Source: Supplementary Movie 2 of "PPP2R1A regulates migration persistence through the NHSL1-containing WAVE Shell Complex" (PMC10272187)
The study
The authors look for proteins that control how single cells migrate, in particular how long a cell keeps its direction (migration persistence), in connection with the RAC1-WAVE-Arp2/3 pathway that builds branched actin in lamellipodia. One candidate is PPP2R1A, a scaffold subunit of the PP2A phosphatase complex.

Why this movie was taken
It is a random 2D migration assay in MCF10A human mammary epithelial cells, immortalised but not transformed, genome-edited so that one RAC1 allele carries Q61L and encodes constitutively active RAC1. Left panel: cells transfected with control siRNA pools (si CTRL). Right panel: cells transfected with PPP2R1A siRNA pools. Single cells were seeded on fibronectin and filmed with a 10x objective; the images are greyscale with no fluorescent marker described. Red lines are the tracks of individual cells, from manual tracking. The printed clock runs from 00:00 to 05:55 h over 72 frames, about 5 min apart. Scale bar 40 µm.

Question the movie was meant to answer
In cells with constitutively active RAC1, does depleting PPP2R1A affect how single cells migrate and keep their direction, compared with control cells?

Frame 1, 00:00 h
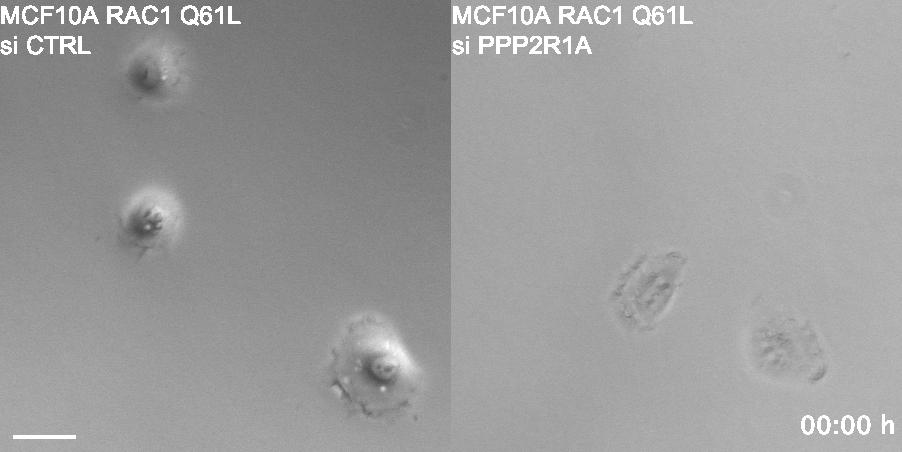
Each MCF10A cell here is an isolated epithelial cell crawling without neighbours, so its direction depends on where it builds its own leading edge. From other work, GTP-bound RAC1 activates the WAVE complex, which switches on Arp2/3. Arp2/3 then nucleates branched actin that pushes the membrane out as a lamellipodium, while integrins grip fibronectin and myosin retracts the rear. Feedback that keeps RAC1 active at an existing front lets a cell hold its course. Q61L blocks GTP hydrolysis, so one allele supplies RAC1 that stays on. The experiment asks whether persistence still needs PPP2R1A, the PP2A scaffold, when RAC1 no longer has to be activated; a loss would suggest that PPP2R1A acts downstream of RAC1 or in parallel to it.

At the start, all the cells are attached but spread to different degrees. Two control cells are compact around a thick central body, while the third has spread a broad, thin lamella with an irregular, probably ruffling margin around its nucleus. Both depleted cells are spread and slightly elongated with ridged surfaces, so they can still adhere and spread. Contrast differs between the panels, so cell thickness cannot be compared. No tracks exist yet, and one frame cannot reveal direction or persistence.

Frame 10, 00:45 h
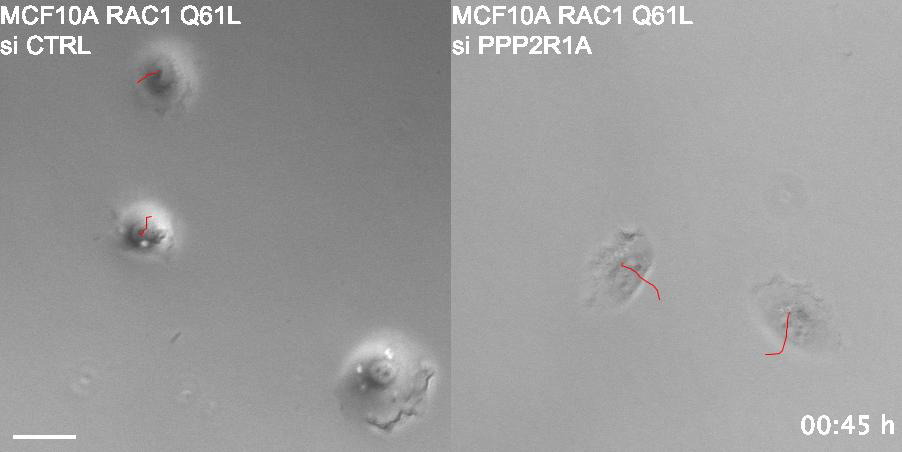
Both PPP2R1A-depleted cells are already migrating, so depletion has not blocked protrusion or translocation while RAC1-Q61L is present. The left one moves about 30 µm on a gently bending path, with its ruffled margin ahead of the body and its long axis roughly across its course. That fits a broad lamellipodial front. The right one turns sharply within the first 20 minutes, then holds its new course as ruffles develop along the margin facing that way, probably because a new front has outcompeted the old one.

The two tracked control cells stay compact and shift only about 13 µm each, one with a sharp turn. The spread control cell, which carries no track, confirms that its margin ruffles. Its folds first lie along one flank, then by 00:40 a long fold rises on an adjacent flank while the opposite edge starts to draw in. Its nucleus moves only about 3 µm, so active RAC1 is driving protrusion there before the body has followed any one front. Four short tracks cannot establish a difference in persistence, and the controls' lesser spreading may contribute.

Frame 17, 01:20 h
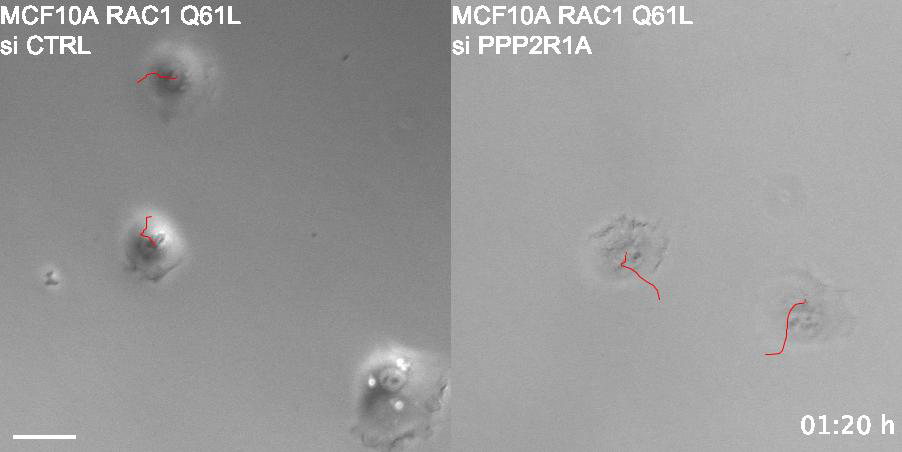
The PPP2R1A-depleted cells now lose the courses they held earlier, probably because new protrusive sites compete with the old front. In the left cell, the nucleus stalls while a broad lamella forms on one flank. Ruffling then shifts around the margin to the adjacent side by about 01:10, and the cell body follows at a sharp angle, gaining only about 6 µm. The right cell bends steadily onto another heading as a thin lamella spreads on that side. Protrusion therefore continues, but its position is less stable.

Among the controls, the upper cell keeps roughly the same heading for another 12 µm, with ruffles at its forward side, while the middle cell turns again and extends a ruffled lamella in its new direction. In the untracked cell, ruffles now stay on one general side, the opposite edge continues to draw in, and the nucleus begins to advance, by about 4 µm, so one front has probably begun to pull the body. Turning occurs in both conditions, so a depletion effect remains unproven.

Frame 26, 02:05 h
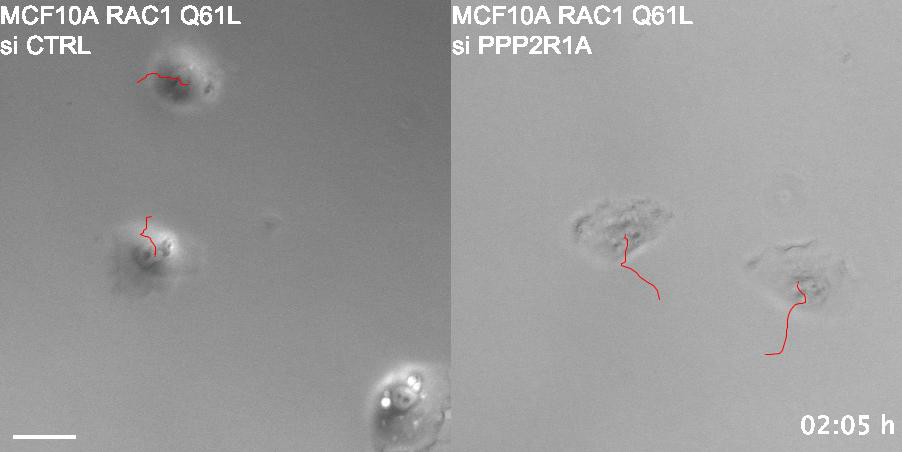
The PPP2R1A-depleted cells can still build a single dominant front, but they also replace it. In the left cell, separate ruffling patches on two flanks at 01:30 give way by 01:40 to one ruffled arc. The cell then becomes a broad half-moon with a smooth rear, and its nucleus follows about 12 µm on a straightening course. The right cell instead throws up a ruffled arc on a new flank by 01:30, while its nucleus stays almost still until about 01:35-01:40, then hooks around to follow. Branched-actin protrusion probably sets the direction first, with the cell body pulled after it by adhesion and contraction.

The upper control keeps its heading for another 8 µm behind forward ruffles, and the middle one spreads a thin lamella as it creeps about 6 µm. The untracked control advances about 13 µm with its ruffled side leading, so its front now lasts and carries the body. The left depleted cell's recovery weakens my suggestion that depletion generally destabilises the front.

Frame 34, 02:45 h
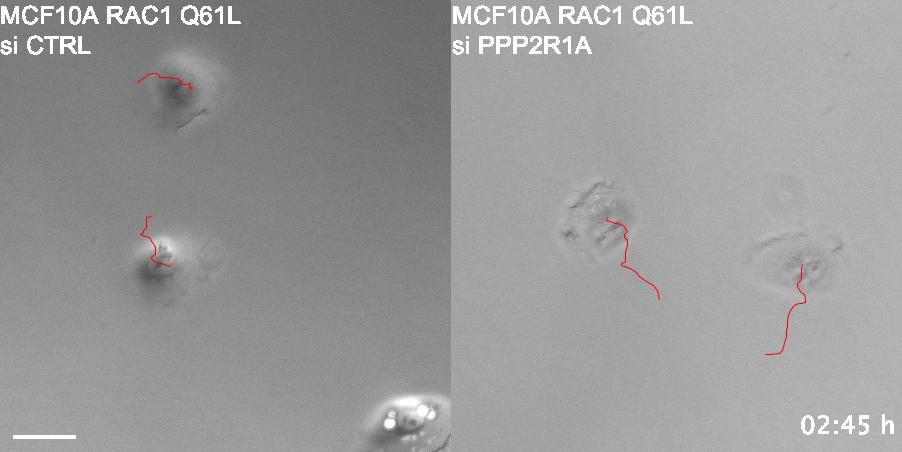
The PPP2R1A-depleted cells show that a ruffling front can move around the cell margin with or without the body following. In the left cell, the half-moon shape is lost as its far flank draws in. Ruffling spreads to the opposite flank by about 02:30, and the nucleus turns that way by 02:40, so its straight run did not last. In the right cell, ruffles appear on one flank around 02:25-02:30, but the nucleus keeps nearly the same heading for about 11 µm. A brief ruffle probably steers the cell only if adhesion holds it and the rear retracts to match.

The controls show similar competition. The upper cell almost stalls as ruffles develop on a flank off its course. The middle cell protrudes on two sides, then its nucleus turns toward the thin lamella that spreads on one of them. The untracked cell advances about 15 µm, but its front leaves view. Front switching therefore occurs in both conditions, and these tracks still show no clear depletion effect.

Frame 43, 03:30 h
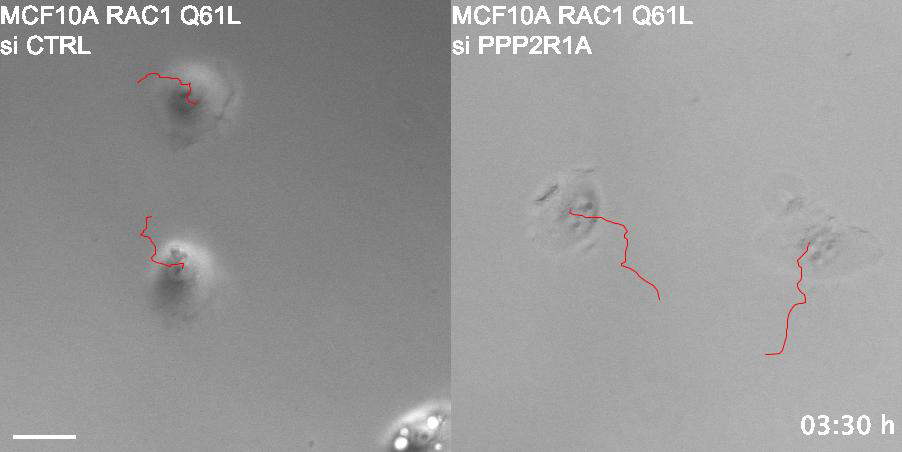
The left PPP2R1A-depleted cell now holds one front long enough to make a nearly straight run of about 24 µm. Ruffles stay along its forward side, and by 03:10-03:20 its rear is a smooth arc, so actin-driven protrusion and rear retraction are probably aligned. The right depleted cell first ruffles on opposite flanks, then stretches across its course by 03:10. Its nucleus swings onto a new heading and ruffles reach forward by 03:30. It still covers about 16 µm, no slower than in the interval before, so competing protrusions divert the body without stalling it.

The controls keep shifting their fronts. The upper cell turns as a ruffled arc forms, fades by about 03:10 and returns on the same flank. In the middle cell, a strong fold on one side dissolves by 03:15, ruffles appear at an adjacent edge, and the track then hooks that way.

Since the start, both depleted cells have moved about 75-80 µm net, versus roughly 40 µm for the tracked controls. Their paths are also nearly twice as long, about 90-95 µm against 50-55 µm, so faster crawling explains most of the lead. So far depletion has not made these tracks less straight.

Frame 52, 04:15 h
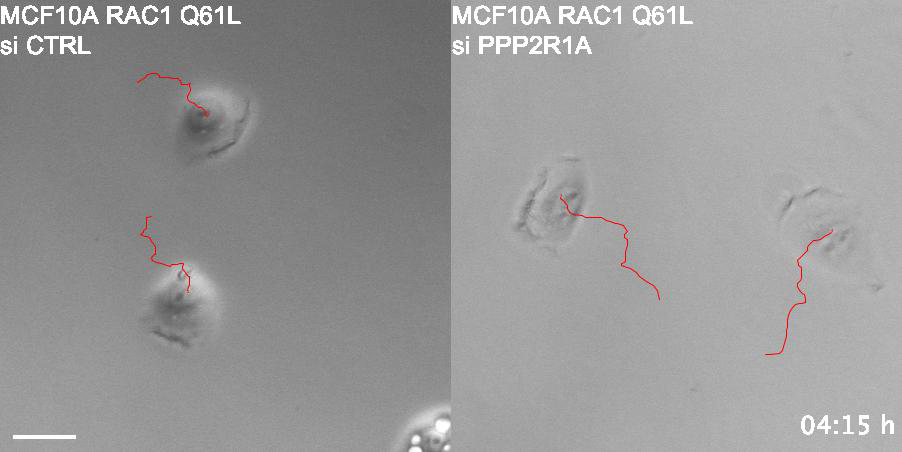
The control cells now keep a front on one side long enough for the body to follow, so constitutively active RAC1 can support directed runs with PPP2R1A present. In the upper cell, ruffles fade at about 03:40, return along the forward margin by 03:50, fade again, and form a strong arc by 04:15, while the nucleus moves about 11 µm toward that same side. The middle cell spreads a broad lamella whose ruffles wander between its forward flanks, yet its body advances about 14 µm, probably because it averages these protrusions into one direction.

The left depleted cell regains a half-moon shape with a smooth rear, but its nucleus turns obliquely to the ruffled front and gains only about 11 µm. The right one bends onto a new course for about 16 µm behind forward ruffles; by 04:10 a ruffled arc arises on a flank off that course, a possible competing front. Displacements over this interval overlap between conditions, at about 11-14 µm for controls and 11-16 µm for depleted cells, so the depleted cells' earlier lead in speed has nearly gone, and a difference in persistence remains unproven.

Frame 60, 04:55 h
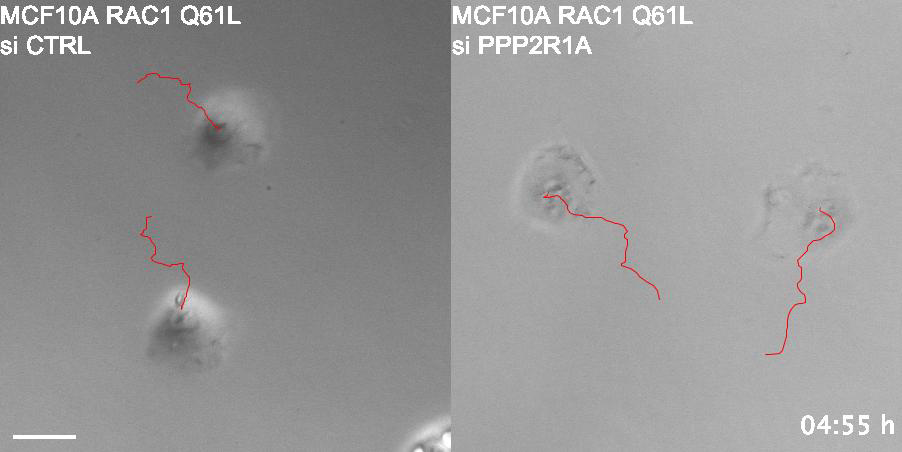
Both PPP2R1A-depleted cells now reorient around new protrusive sites. The left one keeps its half-moon shape with a sharp, smooth rear until about 04:40, then its nucleus stalls. By 04:50 the cell has rounded, with ruffles on the flank that had been its rear. It probably dismantled one front and rebuilt protrusion near the opposite side, although the body has not yet followed. In the right cell, the competing ruffled arc noted at 04:10 proved lasting: the nucleus creeps until about 04:35, then hooks toward the arc, again following the lamella with a delay.

Both tracked controls instead move about 11-12 µm on nearly straight courses. Their ruffles fade and return, and in the middle cell they swap between forward flanks, but they stay on the leading side. Transient ruffles therefore need not mean lost polarity. This contrast would fit PPP2R1A helping to stabilise a front even when RAC1 is active, but the controls turned repeatedly earlier, so two cells per condition cannot settle it.

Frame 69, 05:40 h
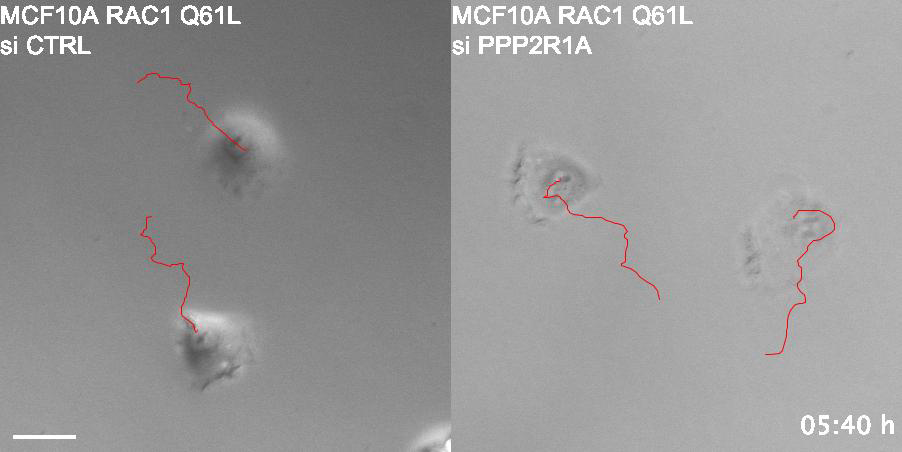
The left PPP2R1A-depleted cell now divides its protrusion between opposite ends. Its nucleus follows the former rear flank, where ruffles formed by 04:50, and nearly doubles back over about 15 µm. But by 05:20 the cell is elongated with ruffles at both ends, still present at 05:30, and by 05:40 the ruffled margin lies opposite the nucleus's recent course. Neither front has probably suppressed the other for long, which would cancel much of the traction. The right cell instead keeps ruffling on one side, and its nucleus completes a U-turn toward it over about 18 µm, so depletion can still leave a front that lasts.

Both controls keep going: the upper one runs almost straight for about 22 µm, and the middle one bends once, then follows its intermittent forward ruffles for about 18 µm.

Net displacements are now about 90-100 µm for depleted cells and 80 µm for controls. The controls have nearly caught up through straighter late runs, which fits lower persistence after depletion but does not prove it in four cells.

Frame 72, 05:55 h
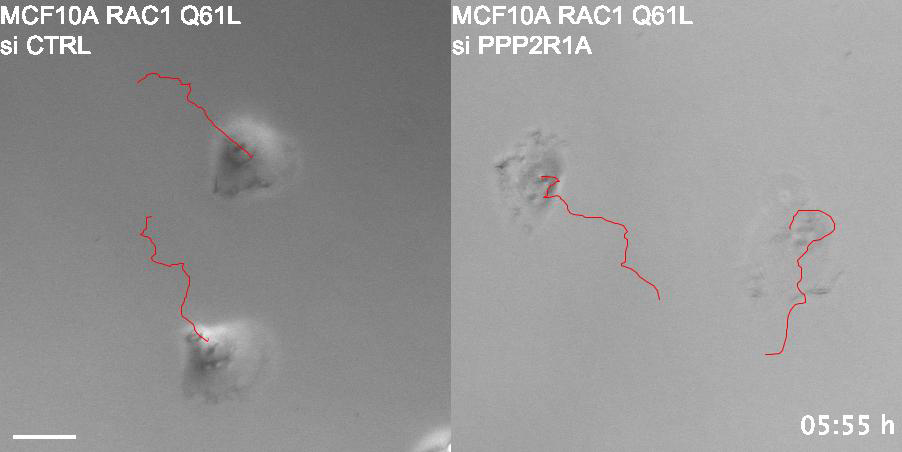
The left PPP2R1A-depleted cell resolves its competing ends: by 05:45 the trailing end has drawn in, leaving a smooth rear opposite a ruffled front. Its nucleus then reverses and follows that front for about 11 µm, but ruffles scatter more widely around the margin by 05:55. The right cell curls about 7 µm back toward its starting point, and a second ruffling patch joins the first. These fronts drive movement but do not fix its direction. Both controls keep their courses for about 7-9 µm, and the upper one stays directional although new ruffles mark an adjacent flank.

Net displacements finish near 87 µm for both controls, from paths of 100-108 µm, and at about 82 and 107 µm for the depleted cells, from paths of 138-149 µm. The late reversals would fit PPP2R1A helping to stabilise one branched-actin front even when RAC1 is active, downstream of RAC1 or in parallel. But over its first 95 µm of path every cell got about equally far, 75-83 µm net, so the contrast rests on late turns in two cells and cannot establish the effect.

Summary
Each isolated MCF10A cell steers by where it maintains protrusion. From other work, active RAC1 drives branched actin through WAVE and Arp2/3, while adhesion and contraction bring the body along. Despite RAC1-Q61L, cells in both conditions could confine ruffles largely to one side and migrate.

Until about 03:30, the two tracked controls crept and turned repeatedly, while both PPP2R1A-depleted cells covered nearly twice the path at least as straight. The depleted cells made directed runs, notably the left one from 02:45 to 03:30, but also replaced their fronts at 01:10-01:40 and after 04:10. From about 04:15, both controls kept fairly steady courses although their ruffles came and went. The depleted cells then reoriented: the left one doubled back, ruffled at opposite ends at 05:20-05:30, and reversed again after 05:45. The right one made a U-turn. By 05:55, net displacements were similar, roughly 80-110 µm, but the depleted cells had followed longer paths.

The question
The movie answers only partly. Depleted cells adhere, protrude and migrate, so PPP2R1A knockdown does not abolish motility. Over the whole movie, net displacement over path length is about 0.87 and 0.80 for the controls, but 0.77 and 0.55 for the left and right depleted cells. That suggests less persistence, and the frames from 04:55 to 05:55 show it best. Two points weaken it. Until 04:15 the depleted tracks are slightly straighter (about 0.85, against 0.76-0.80), and over their first 95 µm of path all four cells end 75-83 µm from the start. Depleted cells travelled nearly 40% farther in total, which itself lowers straightness. The late reversals would fit PPP2R1A acting downstream of RAC1 or in parallel. Later work describes PPP2R1A as a partner of a WAVE Shell Complex containing NHSL1, which sustains branched actin at the front through positive feedback (PMC13578402). No marker reports that here, and two tracked cells per condition, without shown knockdown, cannot establish the effect.

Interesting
1. Fronts form even with constitutively active RAC1. Its recruitment, the remaining wild-type RAC1, or WAVE regulation may restrict protrusion locally. I am confident of the polarity, but unsure of the cause. In the companion movie of parental MCF10A cells, the two depleted cells stay rounded and wander, while here they are flat, so active RAC1 may also support spreading; two cells each make this tentative. Image RAC1 activity and WAVE together, then activate RAC1 locally with light, and compare spread area in both lines.

2. The nucleus often follows a new front late: in the right depleted cell, about 5-10 minutes after the 01:30 arc and about 25 minutes after the 04:10 arc. Adhesion maturation or rear contraction may decide which protrusions steer. I am fairly confident of the delay, but only in a few events. Correlate lamella and nucleus motion while imaging paxillin and myosin, with and without mild myosin inhibition.

3. The controls' courses straighten late, from about 0.75 net over path before 03:30 to 0.9-1.0 after it, while ruffles fade and return on the leading side. Polarity memory may outlast individual ruffles and mature with spreading or matrix deposition. This is tentative, with two cells. Track many cells for longer, vary time since plating, and compare front lifetime with ruffle lifetime at matched speeds.

